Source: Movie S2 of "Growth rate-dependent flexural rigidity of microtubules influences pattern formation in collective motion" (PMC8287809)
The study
The authors measure the flexural rigidity of single microtubules in vitro, without cells, using tubulin purified from porcine brain. They vary the tubulin concentration during polymerization (20–200 µM) and compare growth rate with rigidity.

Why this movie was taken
It is a recording of the kind used for the rigidity measurement, for a microtubule elongated in 30 µM tubulin and stabilized with paclitaxel. A biotinylated seed labelled with Alexa Fluor 488 is fixed by streptavidin to a gold stripe on the substrate, so the filament is tethered at one end; the segment to its right (orange red) is free. The orange-red dye is not named for this assay; it is probably tetramethylrhodamine. Two-colour epifluorescence, 100× objective, one panel. Images were taken at 2.5 frames per second and are played at 15× real time; the printed clock runs from 00:00 to 01:00, apparently min:s. The file's 241 frames exceed the 150 expected for 1 min, so the exact frame spacing is unsure. Scale bar 5 µm.

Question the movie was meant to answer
How do the shape and position of the free segment behave over time?

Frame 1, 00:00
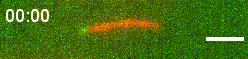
The system is a single microtubule, a hollow tube about 25 nm wide built of αβ-tubulin dimers stacked into protofilaments, which are bonded side by side. That tubular lattice makes it very stiff for its thickness, and in cells this lets microtubules bear load and serve as tracks. Here the Alexa Fluor 488 seed, held to gold by biotin–streptavidin, acts as the clamp of a cantilever, and the segment polymerized from it in 30 µM tubulin is the beam. Paclitaxel suppresses depolymerization, so length should stay nearly constant and the shape should report mechanics rather than growth or shrinkage. With no motors described, the expected driving force is thermal: water molecules strike the filament and its elasticity pulls it back, so a more flexible lattice fluctuates more widely.

At this moment the free segment extends about 9–10 µm from the faint seed in a shallow arch, rising away from the clamp and turning back toward the tip, with a bow of roughly half a micrometre. Its apparent thickness is optical blur. One frame cannot tell a momentary thermal bend from curvature built into the lattice, or from drag by flow; a bend that relaxes or reverses around a mean shape would favour the thermal explanation.

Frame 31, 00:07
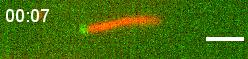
The microtubule swings about its clamp and comes back repeatedly, as expected of an elastic beam driven by thermal collisions. The tip climbs about 1.1 µm by 00:01, falls about 2.2 µm to its lowest position by 00:03, well below its base, and is back near its starting height by 00:04. It rises again at 00:05, sinks to the level of its base at 00:06, and jumps about 1.5 µm by 00:07. This to-and-fro motion argues against steady flow drag, and nothing suggests directed movement. For a filament about 9–10 µm long, a persistence length near a millimetre, typical of microtubules in vitro (PMC4790857), predicts tip excursions of this order, with relaxation in roughly a second or less.

The arch deepens and flattens but never reverses, so thermal bending is probably superimposed on some built-in lattice curvature; more sampling could change that reading. The segment leaves the seed more steeply when the tip is high, but the outer half turns more than the half nearer the seed, roughly 17° against 11° between the lowest and highest positions. That gradient is what a clamped beam should show, so the steepening does not by itself mean that the anchor pivots. Length is essentially unchanged, consistent with paclitaxel stabilization.

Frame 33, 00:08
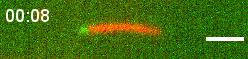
The microtubule swings back down, reversing the climb of the previous interval. Its tip falls about 1.4 µm, from well above the level of the seed to slightly below it, in roughly half a second by the clock and by steps in one direction. A fall this quick fits the estimated relaxation time of a filament this long, so elastic recoil, with thermal kicks adding to or opposing it, is enough to explain it.

The half nearer the seed turns down by about 7° and the outer half by about 10°, while the bow stays near 0.4 µm. A beam held rigidly at its base should turn by about 6° and 11° for this drop, a difference too small to resolve, so the lattice itself bends and no pivoting at the anchor is needed. The persistent arch strengthens the case for built-in lattice curvature. Length stays constant, so the lattice is neither growing nor shrinking detectably.

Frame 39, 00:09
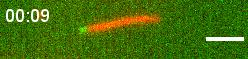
The microtubule swings back up, with its tip rising about 1.5 µm in roughly 1.5 s, but not in a single sweep. The tip first climbs about a micrometre, pauses, sags by nearly half of that, then jumps about 1 µm within a few tenths of a second. Such irregular, reversing steps fit random thermal kicks on an elastic beam better than steady flow or a directed force.

The bow shrinks from about 0.4 to 0.3 µm as the tip rises, and the outer half turns up by about 12° against 7° for the half nearer the seed. That is what a clamped, naturally arched beam should do when it bends upward, so the segment's steeper departure from the seed needs no pivoting at the anchor.

The distal end briefly blurs and fades, probably from movement during the exposure or out of the focal plane. Its full length then returns, so the lattice did not depolymerize.

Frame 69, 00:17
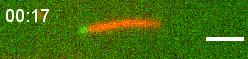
The microtubule makes its largest upward bend so far and then keeps fluctuating about an arched mean shape, as expected of an elastic beam in thermal equilibrium. Its tip climbs in uneven steps to about 2 µm above its base at 00:11, then falls about 1.8 µm to its lowest position of the interval by the end of 00:12. It jumps about 1 µm at 00:13, sinks, reaches about 1.6 µm at 00:14, and swings down and up again through 00:15 before settling near mid-height by 00:17. No position is held for long, and there is no sign of drift in one direction.

The arch is almost flattened at the highest position (bow about 0.2 µm) and deepest at the low ones (about 0.4 µm). Between these extremes the half nearer the seed turns by about 8° and the outer half by about 14°, so most of the tip's travel comes from bending along the lattice. This is how a clamped, naturally curved beam should behave, although small anchor compliance cannot be excluded. The distal half blurs at 00:14, probably by moving during the exposure or leaving focus. Length stays constant, so the stabilized lattice neither grows nor shrinks detectably.

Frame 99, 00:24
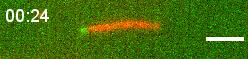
The microtubule goes on fluctuating about its arched mean shape, with swings as wide as before. Its tip rises to about 1.7 µm above its base at 00:18, dips to 0.3 µm at 00:19, climbs to about 1.5 µm at 00:20, and falls to 0.1 µm within 00:21. It rises once more to nearly 1.4 µm at 00:23 and then drops about 1.5 µm, to just below its base, at 00:24 before starting to recover. Stiffness is reflected in the spread around the mean: for this length, a persistence length near 1 mm predicts a standard deviation of roughly half a micrometre, and the spread over these seconds, about 0.46 µm, is close to that. A few seconds sample only a limited number of independent thermal bends, so the agreement is approximate.

The arch again flattens when the tip is high and deepens when it is low, without reversing. With relaxation taking about a second or less, a bend that persists for 24 s is very unlikely to be one lingering thermal fluctuation, so built-in curvature is now the better explanation. The segment's length is unchanged.

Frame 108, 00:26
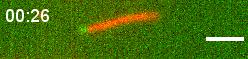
The microtubule makes another large thermal excursion upward. The tip creeps up by about half a micrometre into 00:25, hesitates at that height for about a second, then rises by about 1 µm within 00:26, ending roughly 1.4 µm above its 00:24 position. This hesitation and burst fit random collisions acting on an elastic beam; a motor is neither needed nor described here.

The arch flattens slightly, its bow falling from about 0.4 to 0.3 µm, while the half nearer the seed turns up by about 8° and the outer half by about 9°. A beam clamped exactly where the free segment begins should turn by about 6° and 12°, so a little anchor compliance, or a seed partly unattached beyond the gold, could contribute. The difference is only 2–3°, however, no more than blur or a superposed short-wavelength bend could produce in a single frame, so neither inference is secure. Length stays constant.

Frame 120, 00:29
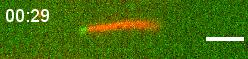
The microtubule recoils from its high excursion, rebounds and sinks again, as expected of an elastic beam jostled by thermal collisions. The tip dips slightly, then drops about 1 µm within a few tenths of a second in 00:27, regains most of that height by 00:28, and falls back by 00:29 to about 1.3 µm below its 00:26 position. Such a quick reversal again argues against steady flow or a directed pull.

The two low positions have similar tip heights but slightly different shapes. In the sharp drop, the bow deepens from about 0.3 to 0.4 µm as the outer half turns down by about 9° and the half nearer the seed by about 4°: this is clear bending of the lattice. At the end of the interval the tip is just as low but the bow is only about 0.3 µm, with the near half a degree or two shallower. Superposed bending modes could produce both shapes, though the difference is close to the blur. Tip height alone therefore probably does not fully specify the bend. The arch never reverses, and length remains essentially unchanged.

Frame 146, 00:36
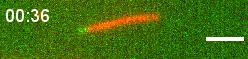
The microtubule passes through a rapid series of thermal excursions, still around the same arched mean shape. The tip drops to about 0.4 µm below its base at 00:30, recovers, dips below again at 00:31, recovers, and climbs about 1 µm to stay high from 00:32 into 00:33. It then falls about 1.1 µm within a few tenths of a second and keeps sinking, to nearly 0.5 µm below its base by 00:34, before rising about 2 µm by 00:36. Positions half a second to a second apart thus differ widely, as expected if relaxation takes about a second or less. The lattice soon loses memory of each bend, so the spread of many such positions can report its rigidity.

The bow is about 0.6 µm at the lowest position and 0.2–0.3 µm at the highest ones, without reversing, which supports thermal bending on built-in curvature. In the final rise the outer half turns by about 18° and the half nearer the seed by about 8°, close to the 17° and 9° expected of a rigidly clamped beam, so pivoting at the anchor is not needed. Length is unchanged.

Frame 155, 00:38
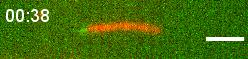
The microtubule spends most of two seconds on the high side of its range, then swings sharply down. Its tip sags about 1 µm by the end of 00:37, regains nearly all of that height by 00:38, and then falls about 1.6 µm to just below its base. The fall takes about half a second by the clock, so it is among the fastest so far.

Elastic recoil can explain the first part of this drop. Water damps a filament this small so strongly that it has no momentum to carry it past its resting shape, so thermal kicks probably pushed the tip on to its low position.

As the tip falls, the bow deepens from about 0.3 to nearly 0.5 µm. The distal half turns by about 12° and the half nearer the seed by about 8°. That gradient means the lattice itself bends, although slight anchor compliance could still add to it. The arch never reverses, and length is unchanged.

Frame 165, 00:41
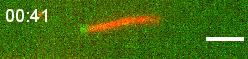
The microtubule makes two upward thermal excursions separated by a deep fall. Its tip rises about 1 µm by 00:39, stays high for roughly half a second, then drops about 1.4 µm by 00:40, to about half a micrometre below the level of its base. It then climbs about 1.7 µm within roughly a second to end high at 00:41. Reversals this wide, at about the estimated relaxation time, again fit random collisions on a damped elastic beam.

The lattice itself bends during this climb. The half nearer the seed turns by about 8° and the distal half by about 13°, while the bow shrinks from nearly 0.5 to 0.3 µm. A rigidly clamped beam of this length should turn by about 8° and 15°, so pivoting at the anchor is not needed here. Blur still allows a little compliance. The arch never reverses, and length is unchanged.

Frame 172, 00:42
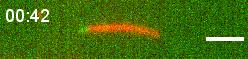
The microtubule holds its high bend briefly, then swings down through its usual position into another low thermal excursion. Its tip stays within about 0.25 µm through 00:41, then falls about 1.7 µm in roughly a second, with no visible rebound, to about 0.6 µm below its base. Elastic recoil can drive the first part, but reaching a position below the mean again requires thermal kicks.

The lattice bends unevenly during the fall. The distal half leads towards the end, deepening the bow from about 0.4 to 0.65 µm; then the half nearer the seed lowers and the bow eases to about 0.5 µm. Short-wavelength bends of a damped beam this size should relax in about a hundredth of a second, faster than the frames can follow, so each frame probably catches a fresh random mixture of them rather than an orderly sequence. The net turns, roughly 10° near the seed and 12° distally, are somewhat more even than the 7° and 15° a rigid clamp predicts, a difference that such a mixture or slight anchor compliance could make. The arch does not reverse, and length is unchanged.

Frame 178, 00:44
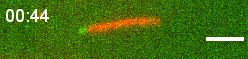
The microtubule recovers from its low position through two upward excursions separated by a quick recoil, again reversing randomly as thermal forcing predicts. Its tip climbs about 1.3 µm and falls about 1 µm within 00:43, then rises, with the largest step last, to end about 1.6 µm above its 00:42 position.

The fall is mostly distal bending: the outer half turns down by about 11° and the half nearer the seed by only about 3°, as the bow doubles from about 0.3 to 0.6 µm. A short-wavelength bend, which can form and vanish between frames, is probably added to the whole-length bend at that moment.

Over the whole interval, the near half turns up by roughly 8° and the outer half by about 13°, close to what a rigid clamp predicts for this rise, so anchor pivoting is not needed. The overall arch does not reverse, and length is unchanged.

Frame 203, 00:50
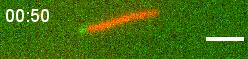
The microtubule dips, rebounds abruptly, spends several seconds near its resting shape, and then makes one of its largest upward bends. Its tip sinks about 1.2 µm to just below its base at 00:45, then jumps back up about 1.3 µm within a few tenths of a second in 00:46. It wanders between about 0.5 and 1.2 µm above the base through 00:49, then climbs about 1.2 µm to end roughly 2 µm above its base at 00:50. This pattern fits thermal equilibrium: small bends cost little energy and are common, whereas this one, about 1.3 µm above the usual height, would cost roughly 3 kT for a persistence length near 1 mm, making it infrequent but expected within a minute.

Both rises bend the lattice as a clamped beam should. At 00:46 the half nearer the seed steepens by about 7° and the outer half by about 11°, and the bow eases from about 0.5 to 0.4 µm. In the last rise the near half turns by about 7° and the outer half by about 9°, and the bow eases to 0.3 µm. The arch does not reverse, and length is unchanged.

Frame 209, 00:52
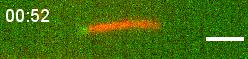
The microtubule recoils from its large upward bend and settles toward its resting shape. Its tip falls about 1.5 µm in about 1.5 s by the clock, ending roughly 0.5 µm above its base. The drop is largest at first, then continues in smaller downward steps without visible rebound. A bent lattice pulls back hardest when most deformed, while water damps any overshoot, so this looks like elastic relaxation with thermal kicks roughening the pace. A single fall cannot yield a reliable relaxation time.

The two halves turn down nearly together, by about 9° nearer the seed and 10° in the outer half, where a rigid clamp predicts about 6° and 13°. The bow rises briefly from about 0.3 to 0.4 µm and eases again, a change no larger than the shape varies from frame to frame. Superposed short-wavelength bends or slight anchor compliance could account for the difference. The arch persists, and length is unchanged.

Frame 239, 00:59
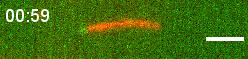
The microtubule passes through its deepest downward bend and several quick recoils, then returns close to where it began the interval, as expected of an elastic beam in thermal equilibrium. Its tip dips about 0.4 µm by 00:53 and rises to about 1.3 µm above its base at 00:54. It then plunges 2 µm within about a second, reaching nearly 0.7 µm below its base at 00:55, the lowest point of the movie so far, and springs back about 1.5 µm within a few tenths of a second. It crosses to slightly below its base again at 00:56, 00:57 and 00:58, recovering each time, before ending near 0.3 µm at 00:59.

The lattice bends as a clamped beam should. In the plunge, the outer half turns by about 18° and the half nearer the seed by about 8°, while the bow deepens from about 0.3 to nearly 0.7 µm. This needs no pivoting at the anchor.

Over the minute, the tip has ranged from about 2 µm above its base to nearly 0.7 µm below, around a persistent arch of unchanged length. That spread fits a persistence length near 1 mm, but how rigidity depends on growth rate requires comparison across many filaments.

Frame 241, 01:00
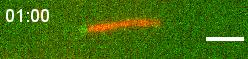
The microtubule ends the minute with a small upward bend, well within its thermal range. Its arch first flattens, with the bow easing from about 0.5 to 0.3 µm while the tip stays at nearly the same height: the middle sinks as the outer half levels. The tip then rises about 0.45 µm, with little further change in bow. A shape change without tip movement suggests that a short-wavelength bend changed between frames while the whole-length bend did not, although shifts this small are close to the blur and imply no order of relaxation.

Over the interval, the outer half turns up by about 6° and the half nearer the seed hardly at all, so the lattice bends and the anchor need not pivot. The overall arch persists to the end, as built-in curvature would, and the length stays constant, as expected with paclitaxel.

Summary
A microtubule is a tube of αβ-tubulin whose bonded protofilaments resist bending. Here a seed held to gold clamps one end, water molecules strike the free segment, elasticity pulls it back and viscous drag damps it. With no motor described, these suffice to explain the motion.

At 00:00 the segment, about 9.5 µm long, forms a shallow arch. Over the minute its tip wanders irregularly, from about 2 µm above its base to nearly 0.7 µm below, around a mean of about 0.65 µm above. It falls about 2.2 µm by 00:03, reaches its highest point at 00:11, rises in a burst at 00:26, drops about 1.6 µm at 00:38 and 1.7 µm by 00:42, jumps 1.3 µm at 00:46, bends strongly upward again by 00:50, and plunges to its lowest point at 00:55 before springing back. There is no lasting quiet spell. The arch usually flattens in upward bends and deepens in downward ones, yet never reverses. At 01:00 the segment is again near its usual shape. Its length stays constant within the blur, as paclitaxel stabilization predicts.

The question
The free segment fluctuates about a stable, arched mean shape while its seed end stays in place. Its tip moves most, without lasting drift: compare the mid-range positions at 00:00, 00:17 and 01:00 with the high bends at 00:11 and 00:50 and the low ones at 00:03, 00:42 and 00:55. Rapid reversals, as at 00:27–00:28 and 00:55, favour thermal bending over steady flow.

The movie answers this clearly for shape and in-plane position. Displacement grows along the segment as expected for a beam clamped at the seed, and the tip's standard deviation of about 0.53 µm corresponds to a persistence length near 1 mm. About 70 independent bends limit its precision to roughly 15–20%, and motion during each exposure would make the lattice seem stiffer. The clock advances one second every four frames, which disagrees with the stated 2.5 frames per second; that affects times but not the spread. One filament in 30 µM tubulin cannot show how rigidity depends on growth rate.

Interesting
First, the arch persists for a minute, far beyond the tip's memory of about half a second. In the companion recordings, a filament grown in 20 µM tubulin holds an arch of the opposite sense and one grown in 50 µM is nearly straight on average, so the curvature probably belongs to the individual lattice. Defects or changes in protofilament number, which stabilizing drugs can induce (PMC8713758), are one possible cause. I am fairly confident of the curvature, not its cause. Cryo-electron microscopy of similar filaments would test this.

Second, the anchor appears firm. The halves turn by about 4.5° and 8.3° per micrometre of tip travel, near the 4.3° and 8.6° expected of a rigid clamp. The fluctuations extrapolate to a bending point at the seed, about half a micrometre before the visible segment; a free stretch of seed or a pivot of about 1° would fit equally well. Firmer or longer attachments would separate these. The apparent upward curve right beside the seed is largely end blur.

Third, the tip loses its memory in about 0.4–0.5 s by the clock, or up to 0.9 s at the stated frame rate, whereas departures from the whole-length bend show no memory from one frame to the next. Neither half of the segment consistently leads the other. Fast relaxation of short-wavelength bends explains this well. In earlier work, relaxation of microtubules shorter than about 10 µm scaled with length squared rather than to the fourth power, which has been attributed to shear between parts of the lattice (PMC6076251). Faster imaging over several lengths would show whether that applies here.

